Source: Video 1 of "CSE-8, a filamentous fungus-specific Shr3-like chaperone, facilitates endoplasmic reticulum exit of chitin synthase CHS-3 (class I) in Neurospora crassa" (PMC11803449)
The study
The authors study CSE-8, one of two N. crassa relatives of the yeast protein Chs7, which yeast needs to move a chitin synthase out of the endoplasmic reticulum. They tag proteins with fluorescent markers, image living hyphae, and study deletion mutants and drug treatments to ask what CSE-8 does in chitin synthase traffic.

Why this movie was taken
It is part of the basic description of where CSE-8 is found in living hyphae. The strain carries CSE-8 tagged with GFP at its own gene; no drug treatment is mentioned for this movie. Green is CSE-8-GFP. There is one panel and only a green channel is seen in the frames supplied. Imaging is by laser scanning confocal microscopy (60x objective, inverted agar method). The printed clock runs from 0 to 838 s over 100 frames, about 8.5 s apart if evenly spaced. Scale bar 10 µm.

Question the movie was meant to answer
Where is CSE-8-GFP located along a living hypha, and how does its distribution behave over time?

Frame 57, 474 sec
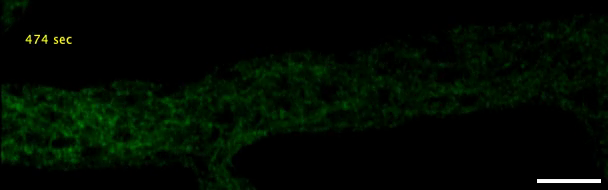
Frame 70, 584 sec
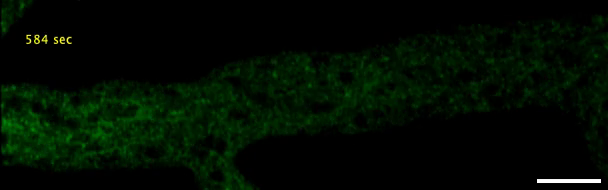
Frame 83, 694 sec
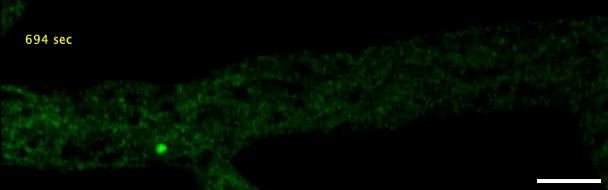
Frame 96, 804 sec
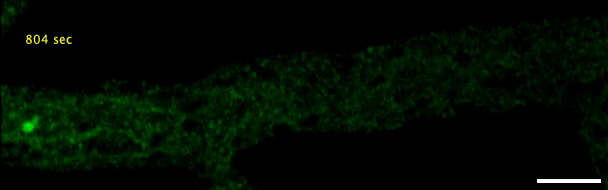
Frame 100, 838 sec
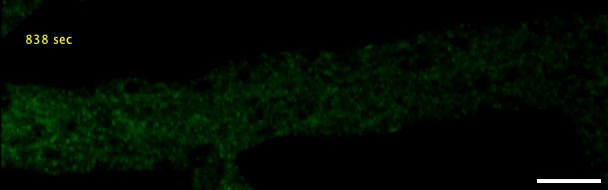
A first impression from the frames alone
Large, very bright CSE-8 bodies recur in old cytoplasm, far from any visible growing tip. The frames show compact bodies about 1.5 to 2 µm across at 592 s, 643-711 s and 804-813 s. Each is much brighter than the surrounding strands and resembles the early apical body in size and contrast. None of this size is seen in the trunk during the first minutes. The rest of the field has dimmed, so bodies this bright probably arrive from less exposed cytoplasm behind the field, or hold very concentrated CSE-8. Their pace matches the surrounding cytoplasm, so bulk flow could carry them. Neither ER strands nor a tip-bound Spitzenkörper explains a discrete body this large in the trunk. Inference: they could be clustered carriers, a storage or quality-control domain of the ER, autophagic or vacuolar bodies, or tagged-protein aggregates.

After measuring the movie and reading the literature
Bright round CSE-8 bodies drift through old hypha
Late in this movie of one hypha, round bright bodies about 1.5 micrometres wide drift forward at about the average speed of the old cytoplasm; they are probably vacuoles filled with the tagged protein, which the same paper already shows in still images.

What cannot be tested comes first: this movie has one colour and one hypha, so what the bodies are is inferred.

The bodies themselves are real. Three sightings, in 16 of 100 frames, cross the old trunk late in the movie: frames 71-72, 77-86 and 95-98. They are 1.3-1.65 µm wide at half height, filled to the centre, and 3.9 to 9.3 times brighter than their surroundings. One fixed brightness test over the trunk in all frames finds them and, earlier, one much smaller spot at frame 12; a test scaled to the background also flags faint elongated patches in frames 35-36. So the fading background alone does not explain their late arrival. The likeness to the Spitzenkörper is partial, since that is wider until it dims.

All three appear near the rear edge and move forward. Net speeds are 0.66 µm/s for the first (one step only), 0.40-0.45 for the second and 0.49 for the third; trunk flow in that period has a median of 0.46 and quartiles of 0.42-0.52 µm/s. Two of three therefore fit transport by flow on average. Against this, individual steps do not follow the flow: the second body moves 9 to 36 pixels per frame where the trunk moves 17 to 29, and the flow estimates are weak in places. Mainly passive motion is likely, not shown. One of three was last seen in the branch mouth. If the tip kept its early speed of 0.23 µm/s, the rear of the field lay 200-250 µm behind it. Arrival of older cytoplasm would explain the timing; that is inference.

The paper supplies the missing marker in a different hypha. Figure 2F shows a very bright CSE-8-GFP sphere within an FM4-64 ring, and the legend places CSE-8 in the lumen of globular compartments; the text names globular vacuoles. The N. crassa protein NOX-1 likewise fills large spherical vacuoles in old regions, whereas prevacuolar compartments look like rings or horseshoes. I favour vacuoles, about 0.7.

ER stress bodies are the main rival, as stress treatments make globules of CSE-8, CSE-7 and CHS-4. Aggregates and autofluorescence remain open without a membrane marker or an untagged hypha. Video 2 gives no clear repeat, 0 of 1, but reaches only 95 µm back.

The observation stands. The flow argument is partly supported, and the list of identities included the likely one. The structure is already in the paper; what is left is a small addition. A vacuole-lumen dye in this strain would settle it.

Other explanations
1. ER whorl or ER quality-control body, perhaps after light stress: about 0.12. For: DTT and tunicamycin drive CSE-8-GFP into globular bodies, partly with BiP, and DTT does the same to CSE-7-GFP and CHS-4-GFP. Against: the bodies come from behind the field, and none is seen to form in the imaged trunk.
2. Aggregate of tagged protein: about 0.08. For: compact and bright. Against: the comparable body in Figure 2F has an FM4-64 membrane, but that is a different hypha.
3. Autofluorescence: about 0.04. No untagged control was found in the material examined.
4. Detached Spitzenkörper or clustered carriers: about 0.03. For: similar brightness; uneven steps would allow active transport. Against: far behind the tip and, for B, into an old branch.
5. Imaging artefact: about 0.01. Against: B is tracked in 10 of 10 frames, and absolute and normalised tests agree on the period.

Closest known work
PMC11803449 (source, opened): nearest. Same protein and same kind of bright globular body with lumenal signal and FM4-64 membrane. Left as new: only that such bodies also cross Video 1, 3 sightings, with 1 entering a branch mouth.
PMC6702951 (opened): NOX-1::mCherry fills the lumen of large spherical vacuoles in older N. crassa hyphae while VMA-1 marks the edge; degradation proposed, as for NCA-2, NCA-3 and CAX. Different protein and tag.
PMC10124863 (opened): prevacuolar compartments 1-3 µm, 50-200 µm behind the tip, rings or horseshoes, not filled; large spherical vacuoles rare in the tip region. Similar size, different form.
PMC10732065 (opened): GFP-ATG8 and PEP4 fill N. crassa vacuoles; autophagy, mostly starvation.
PMC7389182 (opened): review; CSE-7 in a network of elongated cisternae partly vacuolar; no such bodies in the passages read.
PMC8303533 (opened): A. oryzae transporters endocytosed in basal regions are degraded in vacuoles; another fungus.
PMC2043383 (identifier recalled for Riquelme 2007, CHS-3): not in the open collection, not read.

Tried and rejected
A background-subtracted detector flagged ordinary puncta and was replaced by absolute and normalised thresholds. Dimming as the sole cause of late detection was rejected because the absolute threshold gives the same period. Local flow with bodies masked did not match body steps one by one, so only net speeds are claimed, and purely passive motion is not claimed. Whether A and B are one object returning could not be settled; no backward movement was seen. Whether C is B returning could not be tested either, though B was last seen leaving into the branch. Up to 11 clipped pixels per body make peak ratios lower bounds.

